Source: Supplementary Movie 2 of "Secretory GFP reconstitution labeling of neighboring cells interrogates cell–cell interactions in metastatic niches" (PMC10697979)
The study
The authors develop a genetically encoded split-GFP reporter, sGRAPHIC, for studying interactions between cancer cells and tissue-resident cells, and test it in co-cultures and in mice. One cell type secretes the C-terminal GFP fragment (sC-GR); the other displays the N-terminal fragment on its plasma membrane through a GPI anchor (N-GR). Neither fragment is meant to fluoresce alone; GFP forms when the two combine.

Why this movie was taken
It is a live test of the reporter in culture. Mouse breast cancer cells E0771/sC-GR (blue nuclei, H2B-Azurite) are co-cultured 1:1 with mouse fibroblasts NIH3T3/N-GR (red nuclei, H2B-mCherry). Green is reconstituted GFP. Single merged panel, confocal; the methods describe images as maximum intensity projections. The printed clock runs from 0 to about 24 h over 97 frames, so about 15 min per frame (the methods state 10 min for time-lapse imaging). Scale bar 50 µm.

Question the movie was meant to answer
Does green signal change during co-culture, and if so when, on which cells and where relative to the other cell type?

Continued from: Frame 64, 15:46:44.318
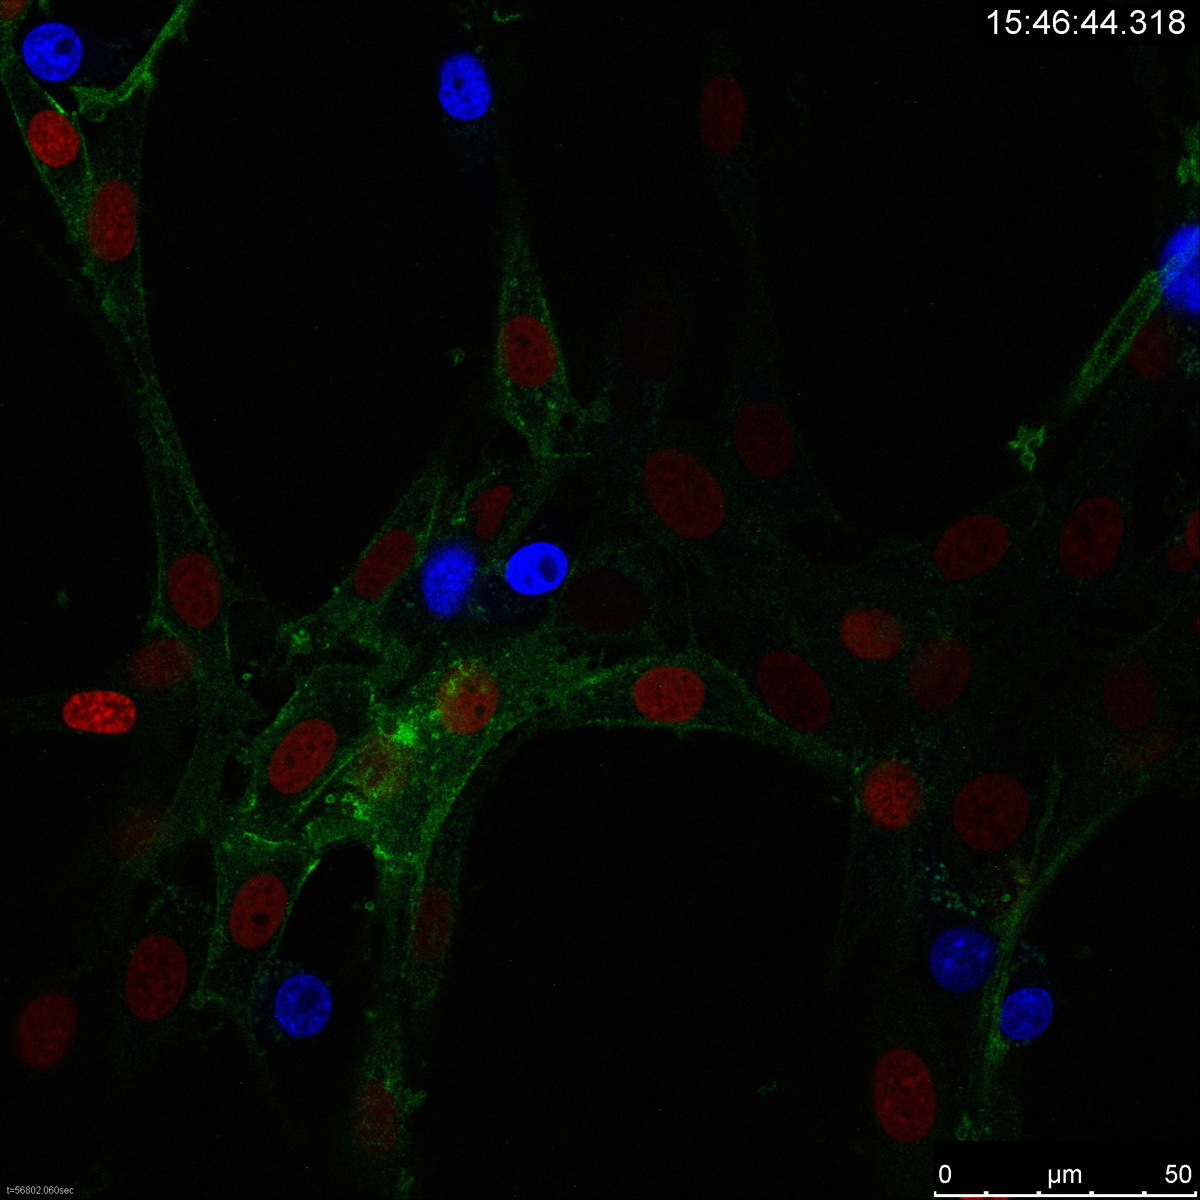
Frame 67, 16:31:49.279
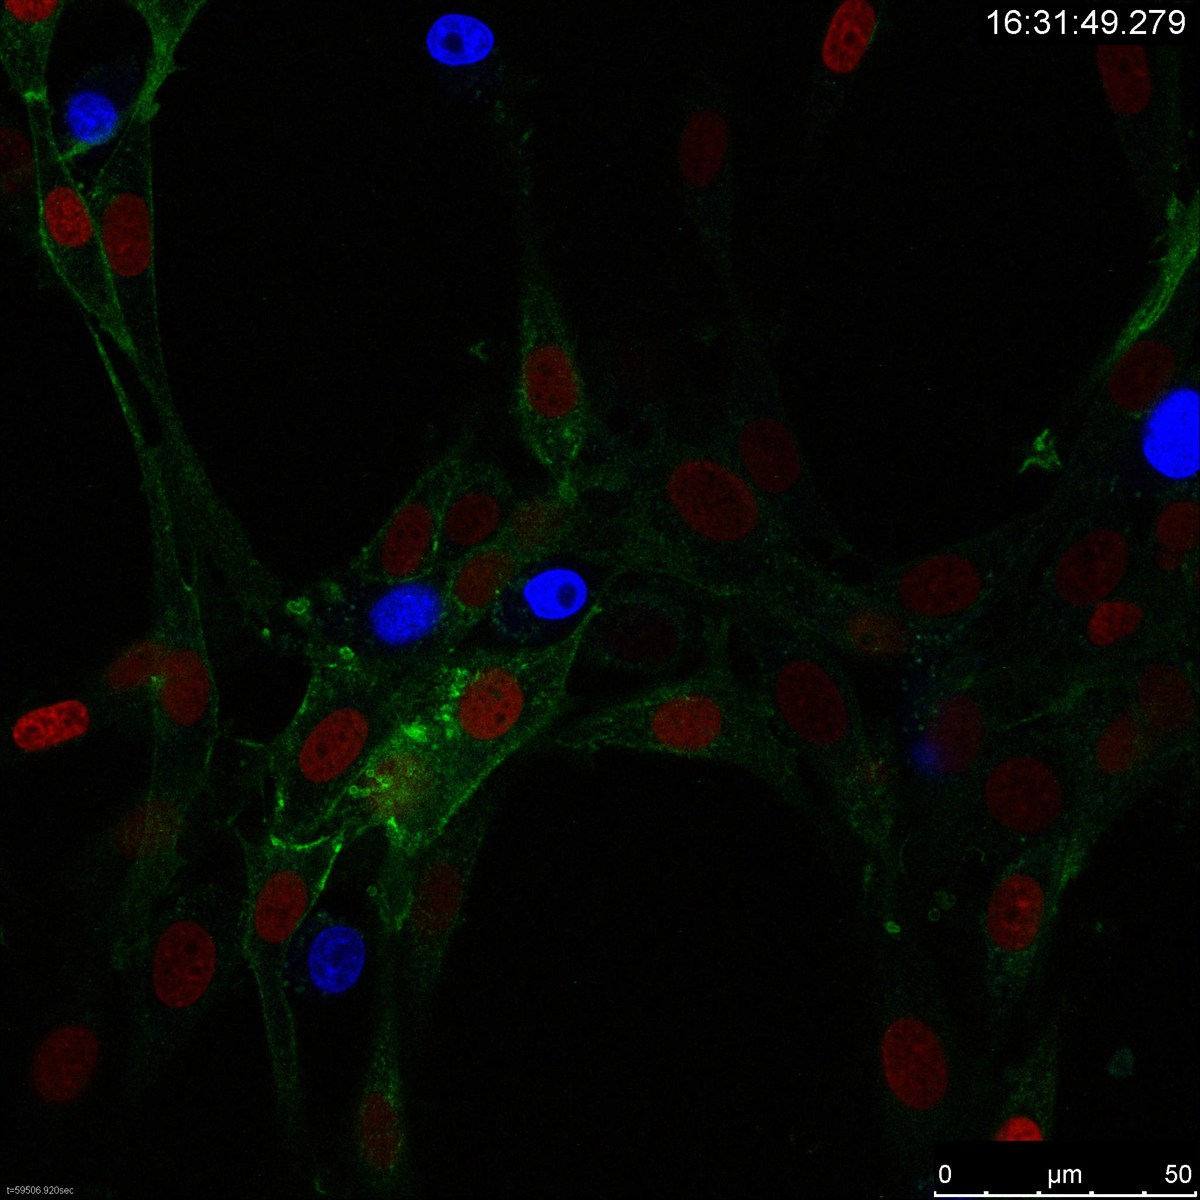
The two distant cancer cells separate, leaving a GFP-positive fibroblast behind, another sign that the label outlasts its source. One leaves the field; the other moves about 40 µm into the faint fibroblast sheet and defocuses by 16:31, probably sliding over or under it. Puncta visible in both the Azurite and GFP channels travel with it, strengthening the autofluorescence reading. The third cancer cell moves about 31 µm along the area's outer edge, away from the strongly labelled process it arrived with, which stays bright. Two fibroblasts newly arrived at the field's edge, with no cancer cell in view nearby, show almost no GFP.

The central fibroblast sheet begins to come apart: a gap opens beside a cancer cell and the arch narrows to a tapered bridge. Grains brighten beside one nucleus, from uptake or membrane crumpling. The two central cancer cells move apart, from roughly 17 to 29 µm. Above them, the divided fibroblast's two nuclei lie side by side by 16:01 and round out by 16:16, in weakly labelled membrane.

The upper fibroblast reverses toward the cluster, its process thinning to a GFP-beaded thread, consistent with retraction fibres.

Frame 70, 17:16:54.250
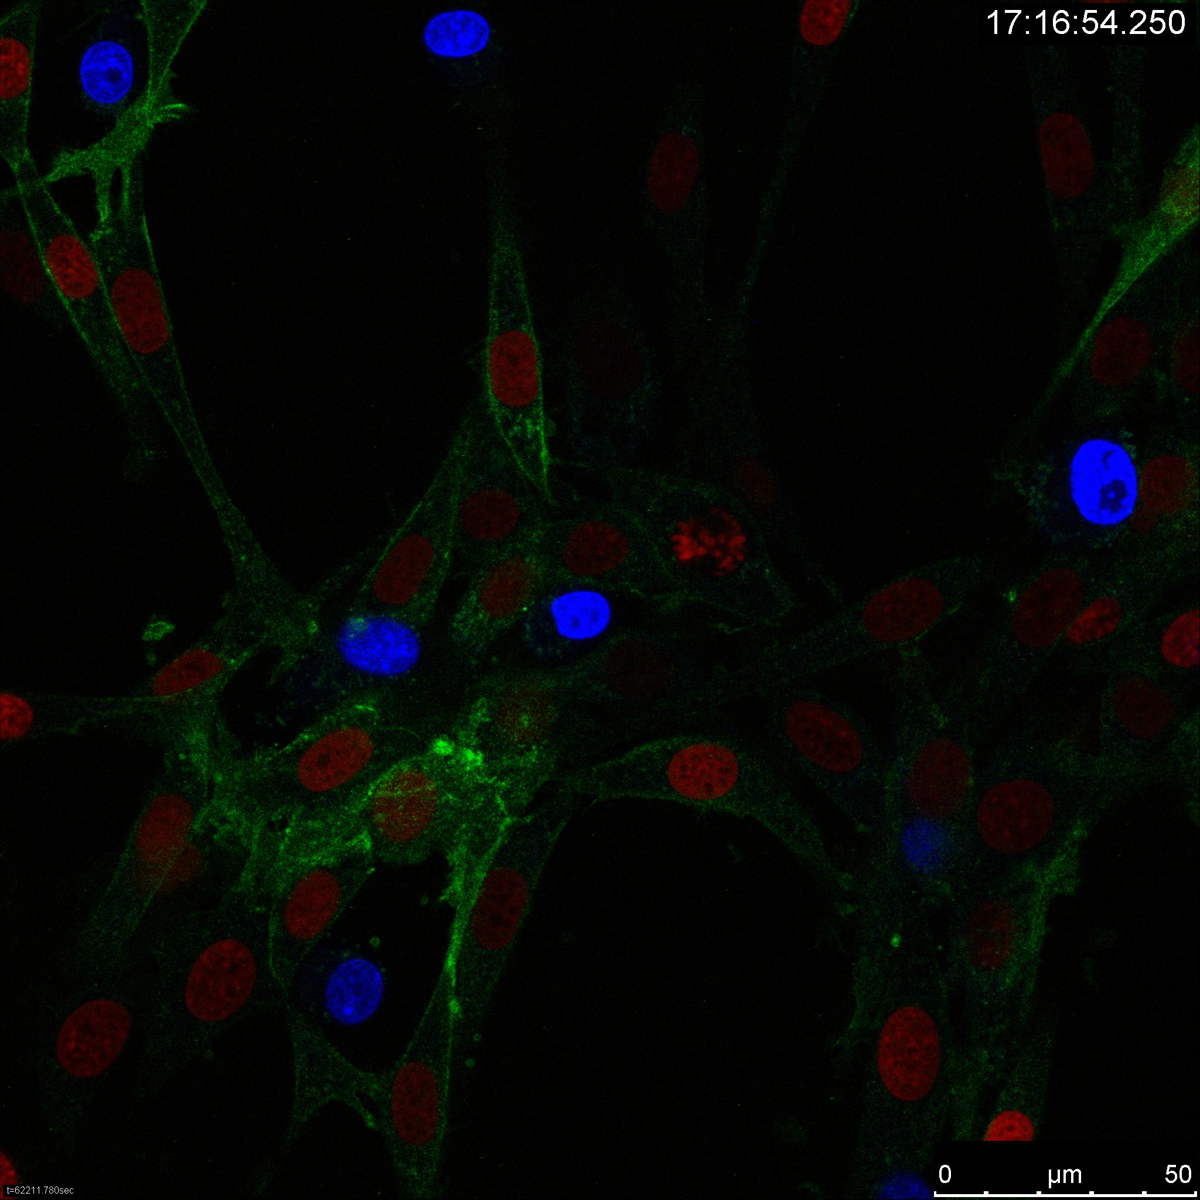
A fibroblast beside the central cancer cells enters mitosis: its chromatin coarsens by 17:01 and by 17:16 is a scatter of condensed chromosomes, probably prometaphase. Only a faint GFP outline surrounds it, though a cancer cell lies within about 30 µm, so captured label still varies widely among neighbours.

The central cancer cells draw further apart, to roughly 39 µm, while the strongly labelled fibroblasts beneath them rearrange into ragged GFP folds and a taut edge around the lower cancer cell. This again looks like redistribution more than capture; the compact perinuclear grains persist.

Farther along the bundle, two fibroblasts slide about 10 to 15 µm away from a cancer cell, and a brightly labelled, fringed membrane web appears between them and it, probably retracting or ruffling fibroblast membrane.

The cancer cell at the distant area's outer edge moves about 16 µm inward with dual-channel puncta, while the defocused one moves a similar distance on. Most fibroblasts around them remain faint, so a passing source does not quickly produce strong label.

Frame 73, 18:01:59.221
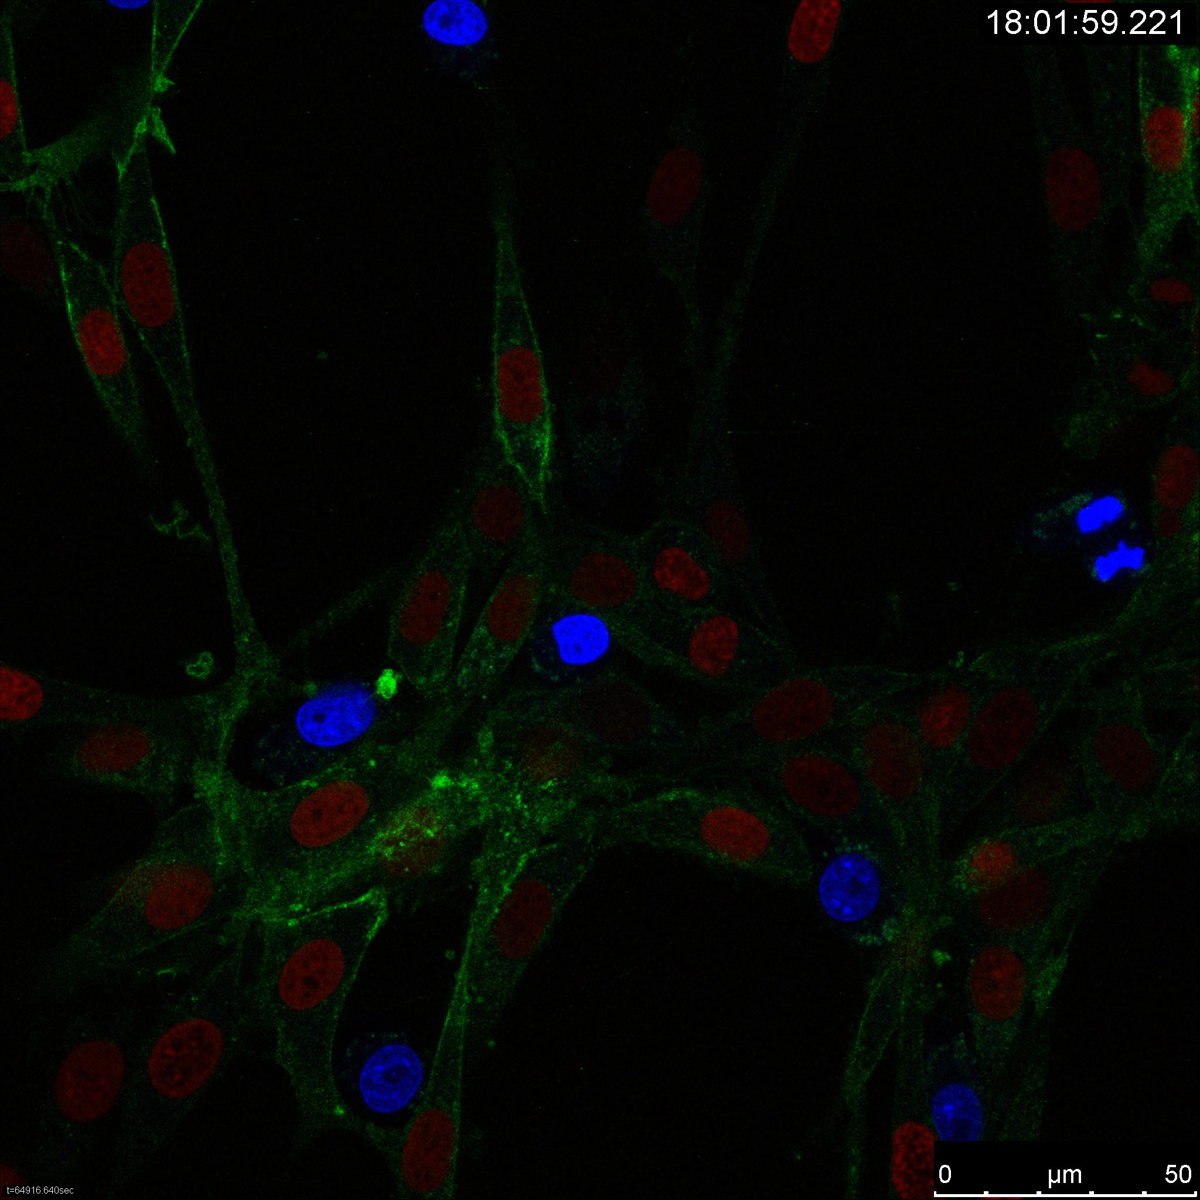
Divisions in both cell types again test where the reporter resides. The mitotic fibroblast beside the central cancer cells reaches anaphase by 17:31, confirming prometaphase earlier, and its respreading daughters stay only faintly outlined by GFP, so division splits its modest label rather than amplifying it. In the distant area a second fibroblast is in metaphase at 17:46 and apparently divided by 18:01. Beside it, a cancer cell goes from condensing chromatin to metaphase and then anaphase; it has dual-channel puncta but no GFP rim, as before.

Two other cancer cells travel about 50 to 60 µm in opposite directions, apparently passing each other along the fibroblasts, although exchanged identities are possible. The fibroblasts they pass remain mostly faint, as expected if brief exposure contributes little before capture and maturation.

In the centre, the cancer cells shift while labelled membrane draws into sharp folds around the widening gap; perinuclear grains persist. A bright GFP clump about 5 µm wide appears against the upper cancer cell by 17:46, probably crumpled or shed fibroblast membrane, though uptake by the cancer cell cannot be excluded.

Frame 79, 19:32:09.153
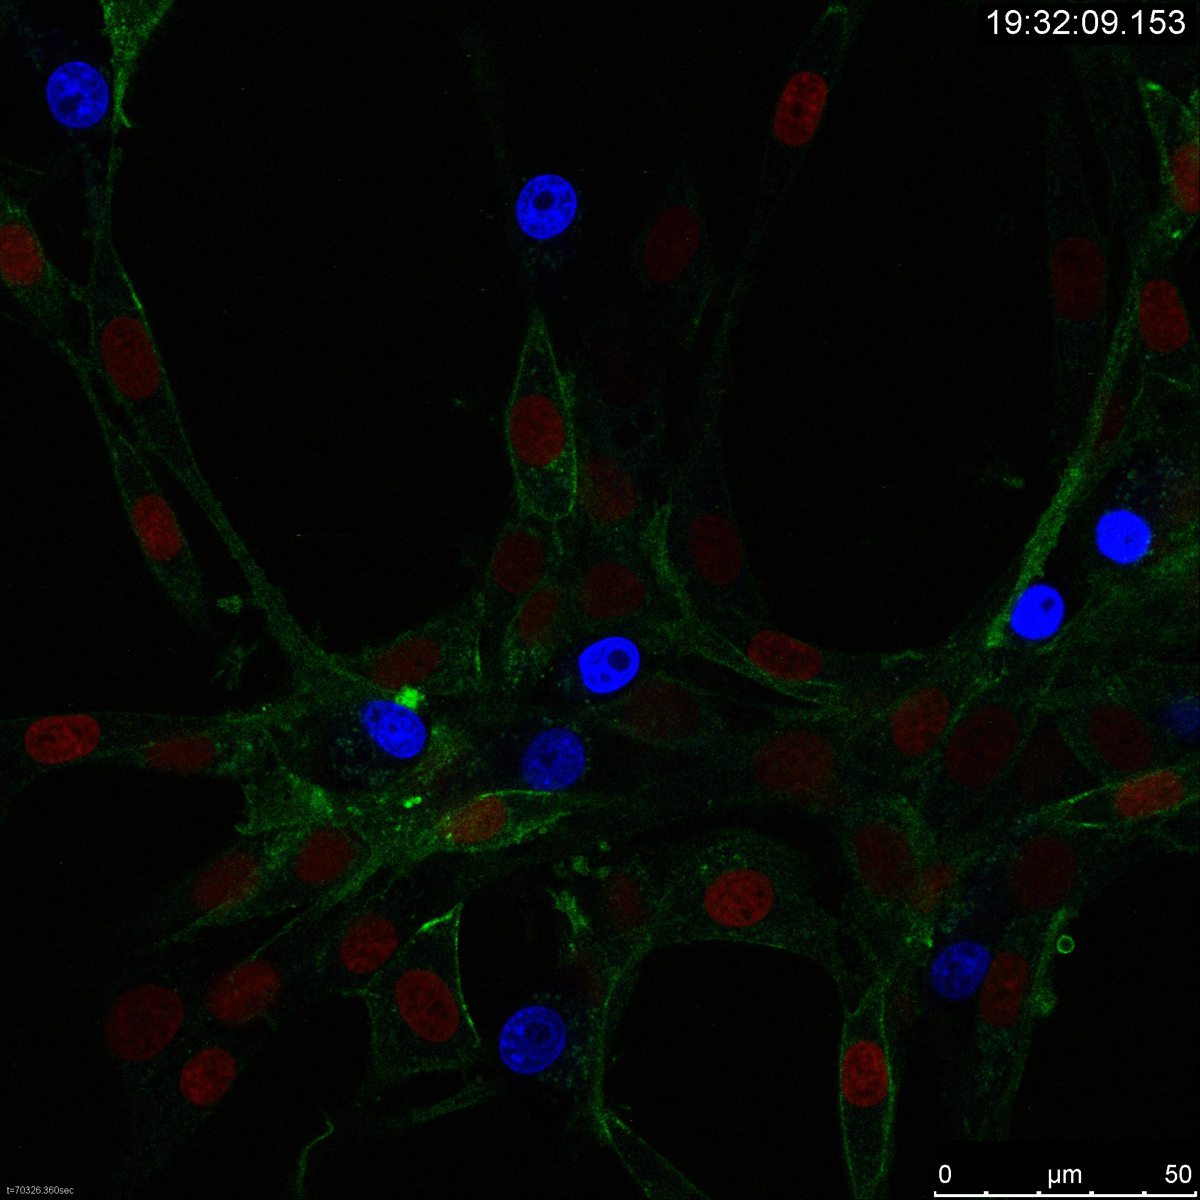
A cancer cell crawls about 60 µm through the fibroblast sheet to join the two central cancer cells, opening a slit between fibroblasts as it passes. One fibroblast beside its path was already labelled; it spreads, brightens briefly along its upper edge by 19:17, then shows finer GFP grains around its nucleus. Uptake with some new capture is plausible, though spreading also exposes older label.

The anaphase cancer cell finishes dividing, and its rimless daughters separate to about 22 µm. A GFP-positive fibroblast process appears beside them by 18:47 and straightens into a cable, too suddenly for capture and maturation, so it probably arrives already labelled. A fibroblast near the lower edge of the sheet goes from prometaphase to anaphase between 18:17 and 18:47, yielding weakly labelled daughters.

Central folds disperse, while the GFP clump stays at the cancer cell's margin as that cell shifts, suggesting adhesion or uptake. A roughly 4 µm GFP ring just outside a fibroblast makes blebbing a likelier source of some earlier rings.

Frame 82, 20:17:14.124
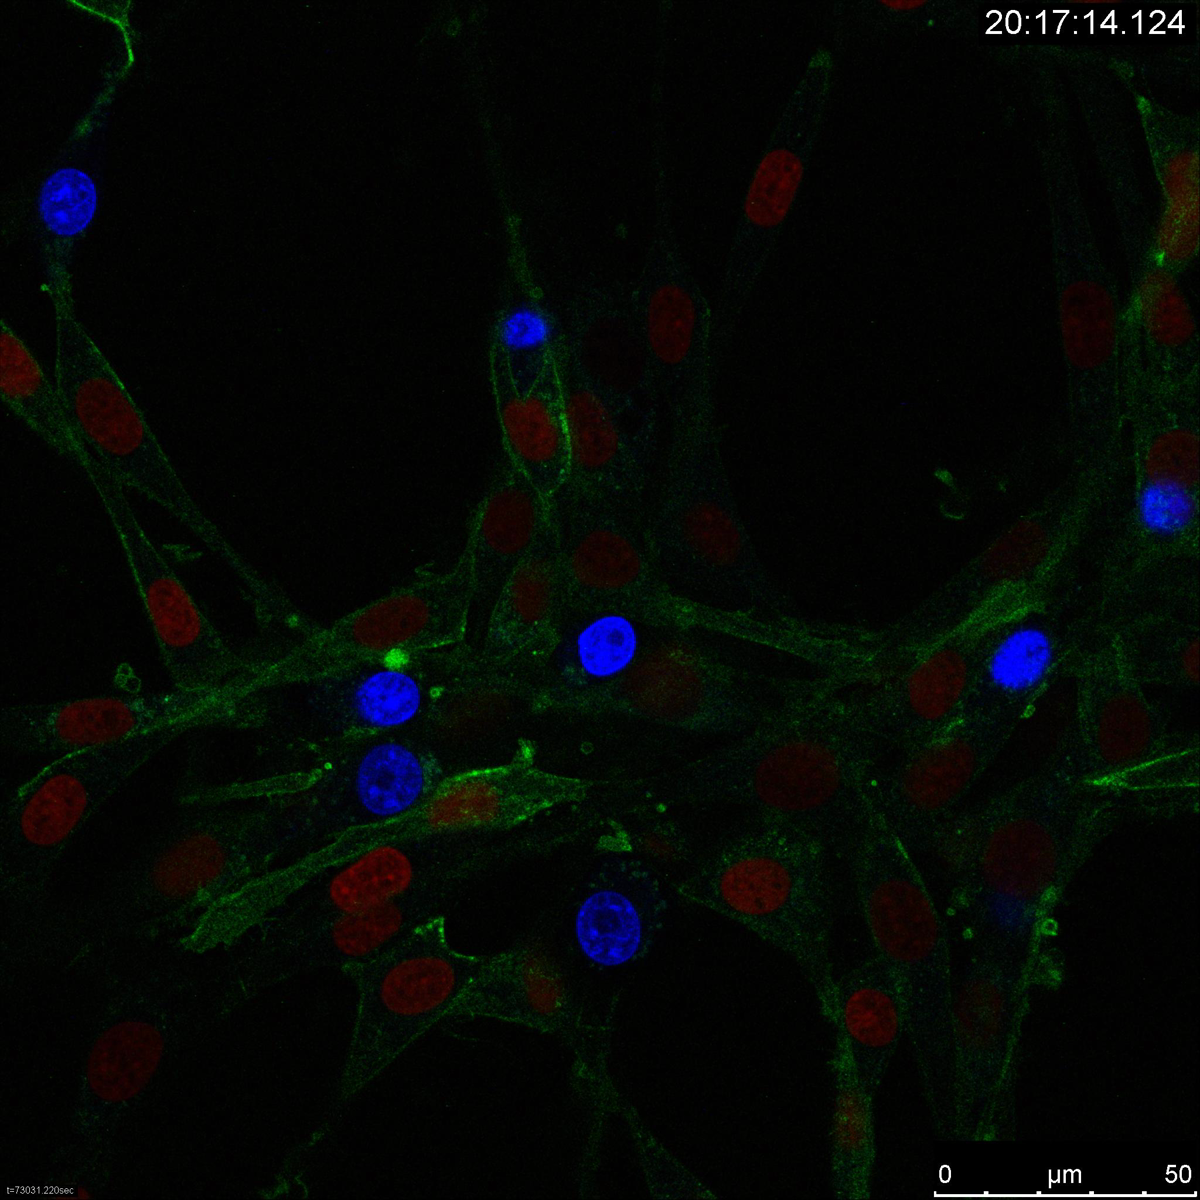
Cancer cells and fibroblasts keep reshuffling, and the fibroblasts mostly redistribute GFP they already hold. One cancer cell crawls about 23 µm onto an already outlined fibroblast, whose tip splits by 20:02 to 20:17 into labelled arms beside it. That label predates the contact, so it reflects earlier or diffusible exposure. The cancer nucleus shrinks in profile, from tilt, squeezing or a focus change.

Along the arched free edge, a fibroblast withdraws a fringed upright margin while its nucleus shifts, possibly sliding toward the right-hand cancer cells. The remaining membranes draw into a smooth labelled band, probably under tension. In the centre, one cancer cell travels about 31 µm to lie beside another, and a strongly labelled fibroblast next to them stretches its crumpled membrane into a long, flat strip.

The GFP clump again follows its cancer cell's margin, strengthening adhesion or uptake. Another cancer cell moves about 26 µm toward the cluster with its puncta, still rimless.

